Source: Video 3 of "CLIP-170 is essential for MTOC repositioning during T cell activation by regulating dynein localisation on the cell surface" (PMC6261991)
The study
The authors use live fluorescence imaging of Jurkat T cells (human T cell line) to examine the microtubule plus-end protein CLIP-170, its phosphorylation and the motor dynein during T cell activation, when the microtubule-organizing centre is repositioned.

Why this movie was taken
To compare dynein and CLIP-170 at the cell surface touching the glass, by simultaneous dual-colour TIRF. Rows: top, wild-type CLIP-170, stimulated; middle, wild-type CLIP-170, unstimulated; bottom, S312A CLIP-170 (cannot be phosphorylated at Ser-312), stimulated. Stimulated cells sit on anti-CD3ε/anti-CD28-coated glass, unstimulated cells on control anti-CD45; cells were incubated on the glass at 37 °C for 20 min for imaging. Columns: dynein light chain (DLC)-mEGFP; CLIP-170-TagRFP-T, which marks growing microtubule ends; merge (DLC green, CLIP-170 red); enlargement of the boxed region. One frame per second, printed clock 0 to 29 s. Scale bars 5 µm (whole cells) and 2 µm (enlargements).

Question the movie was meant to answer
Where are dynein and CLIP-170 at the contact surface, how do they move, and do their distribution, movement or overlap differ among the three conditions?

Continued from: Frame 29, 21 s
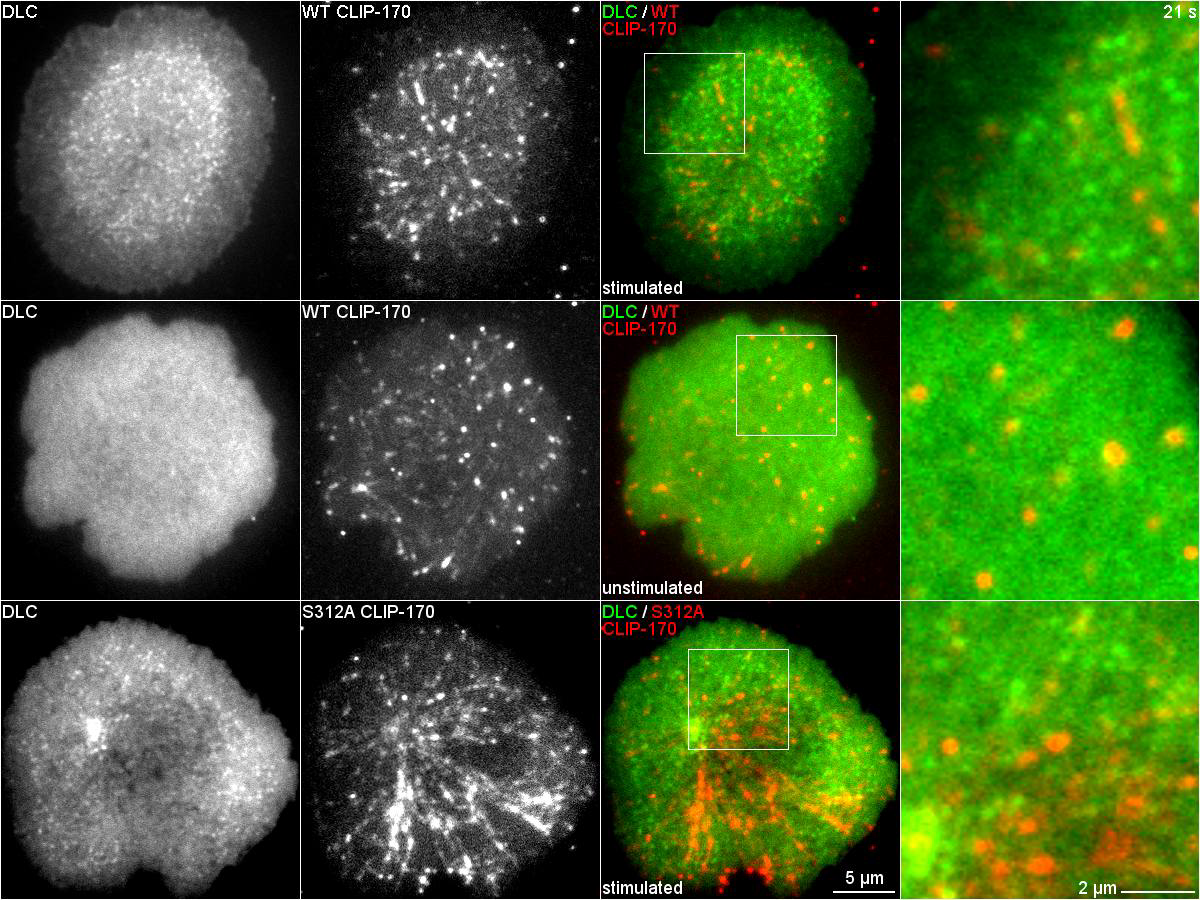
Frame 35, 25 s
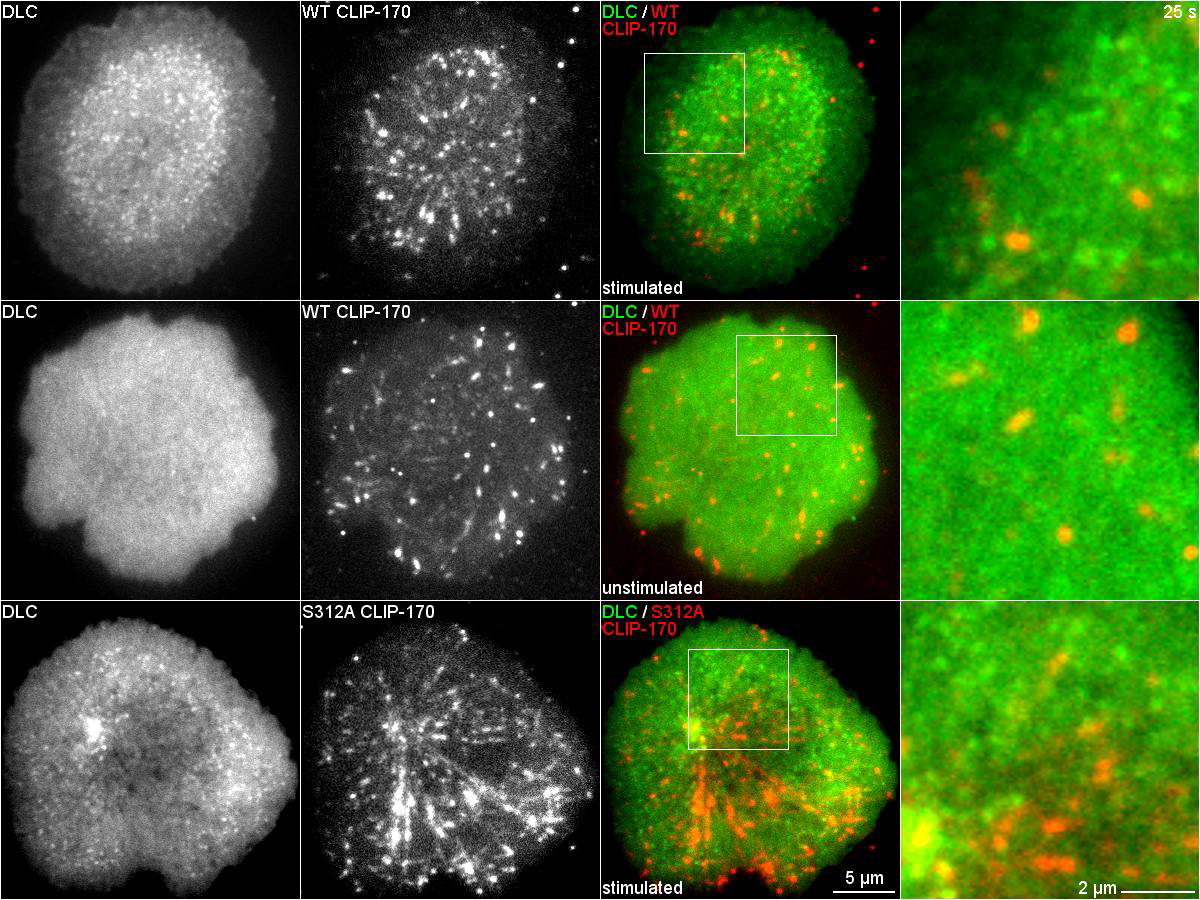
Pauses of unstimulated plus ends look reversible. The bright spot that had contracted at 21 s stretches toward the cell edge from 22 s and advances about 1.2 µm at roughly 0.4 µm/s, fading by 25 s. A dim spot remains near where it began, so two overlapping ends may have separated, or some CLIP-170 lagged on the older lattice. Its neighbour fades without much advance, and another end brightens and elongates almost in place. Resumed growth argues against firm capture there, and DLC still gathers visibly at none of these ends.

In the stimulated wild-type cell, the straight CLIP-170 stretch has split into two by 22 s. The spot that had appeared ahead fades by 23 s, while the comet behind it keeps moving outward at about 0.3 µm/s until 24 s, so the stretch was a brief alignment of two labelled sites on one route. DLC puncta keep their zone as comets turn over among them.

S312A CLIP-170 stays thin in the flank while long, straight tracks still fan from the DLC-rich focus, some now broken into segments. One short segment creeps outward from 23 to 25 s, so mutant-labelled ends probably still grow. The central area stays DLC-poor.

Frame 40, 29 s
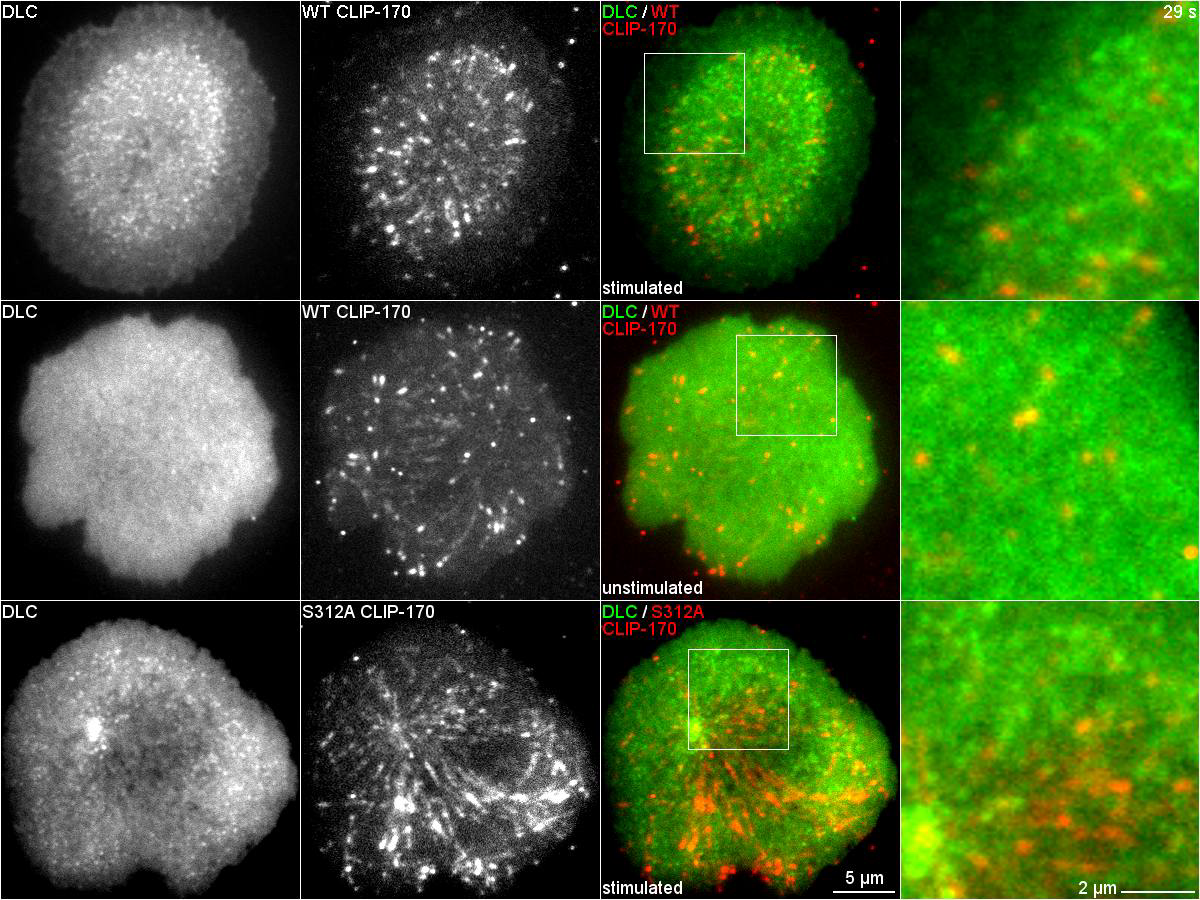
One unstimulated end, about 4.5 µm inside the cell edge, stays nearly stalled. Its CLIP-170 spot shifts only about 0.3 µm from 25 to 29 s, shortening and then elongating again, while most weaker spots nearby come and go within a second or two. Because it keeps its CLIP-170, it may be growing very slowly or along a steep path toward the glass. DLC remains uniform around it.

In the stimulated wild-type cell, comets point outward around the DLC-punctate zone by 29 s, and few enter the smoother rim, whereas unstimulated comets reach close to the cell edge.

S312A CLIP-170 re-forms a strong, curved bundle into the flank, while the track running straight from the DLC-rich focus breaks into segments and bright ends collect near the adjacent cell edge. The microtubule routes persist while their CLIP-170 coverage fluctuates, and DLC there does not visibly follow.

Across the 29 s, DLC and CLIP-170 mainly share territory. Averaged over all moving comets, however, a faint DLC crest of about 2-3% above its surroundings travels outward with stimulated ends, and a weaker one (about 1.6%) trails the unstimulated ends. A small dynein pool therefore probably rides plus ends, too faint to see on single comets, although a trace of signal leaking between channels is not fully excluded. One cell per condition cannot establish general differences.

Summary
In T cells, stimulation normally brings the MTOC to the contact, where cortical dynein is thought to pull on microtubules. CLIP-170 reports the growing ends exploring that surface. After about 20 min on glass, the stimulated wild-type cell holds DLC in puncta inside a dimmer, smoother rim, and the unstimulated cell keeps it nearly uniform. Both patterns last from 0 to 29 s, so they were set up before the movie began. CLIP-170 turns over within seconds, and its moving ends travel mostly outward at about 0.2 µm/s (median) in all three cells. Stimulated wild-type ends fan from a point within about 1 µm of the contact centre. Single unstimulated ends range from stalled to about 0.6 µm/s, and some stall and then restart (near 6-7 s and 21-25 s). In the S312A cell, CLIP-170 marks long routes from a fixed, DLC-rich focus, probably the MTOC. These routes look continuous at 0 s, partly segmented at 7 s, and bundled again at 21 and 29 s. This fits stronger microtubule binding by the mutant, combined with crowded growing ends.

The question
The movie answers this partly. Distribution is clearest: at 0, 14 and 29 s, DLC is punctate in the interior of the stimulated wild-type contact, uniform without stimulation, and in the S312A cell split between an off-centre focus and scattered puncta around a DLC-poor central area. CLIP-170 forms moving comets in both wild-type cells and long tracks in the mutant. Most stimulated DLC puncta stay within about 0.2 µm while they can be followed, with no net direction. Overlap is slightly above chance: about 18% of stimulated wild-type CLIP-170 spots lie on the brightest 10% of DLC area (15% in S312A, 12% unstimulated). Averaged over moving comets, a faint DLC crest travels with the ends: about 3% above its surroundings in the stimulated wild-type cell, 2% in S312A and 1.6%, trailing slightly, without stimulation. The same average for dynactin in the study's companion movie is about 20%. So a small dynein pool probably rides plus ends, while most does not visibly do so. Slight leakage between channels is not fully excluded, although stationary CLIP-170 spots show no consistent DLC signal. In other work CLIP-170 helps enrich dynein at plus ends (PMC5413349). Minus-end-directed movement is unresolved at one frame per second, and one cell per condition shows no general effect.

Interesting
The presumed MTOC in the S312A cell stays about 4 µm from the contact centre, beside a DLC-poor centre, whereas stimulated wild-type comets radiate from near the centre. Blocking phosphorylation may keep dynein from reaching the centre and so leave the MTOC uncentred. Confidence is low to moderate, because the focus is not independently marked. Test: label centrosomes and measure MTOC position and DLC profiles in many cells, including a phosphomimetic mutant.

In the stimulated wild-type cell, CLIP-170 spots are about a quarter as dense in the outer 2 µm as in the interior, while unstimulated spots reach close to the edge. T cell synapses form a peripheral actin ring, and dynein accumulates where actin clears (PMC6608937), so actin might exclude both here, or microtubules might lie above the TIRF layer. The pattern is clear, the cause uncertain. Test: image F-actin and tubulin in three dimensions, then inhibit Arp2/3.

Some unstimulated ends 3.5-5 µm inside the edge keep CLIP-170 while barely moving, and two of them restart. In Jurkat cells KIF21B pauses plus ends, which then shrink or resume growth (PMC7817182); slow or steep growth toward the glass is also possible. Confidence is moderate that they stall in the image plane, low on why. Test: co-image EB1, KIF21B and tubulin with fast, depth-resolved TIRF.

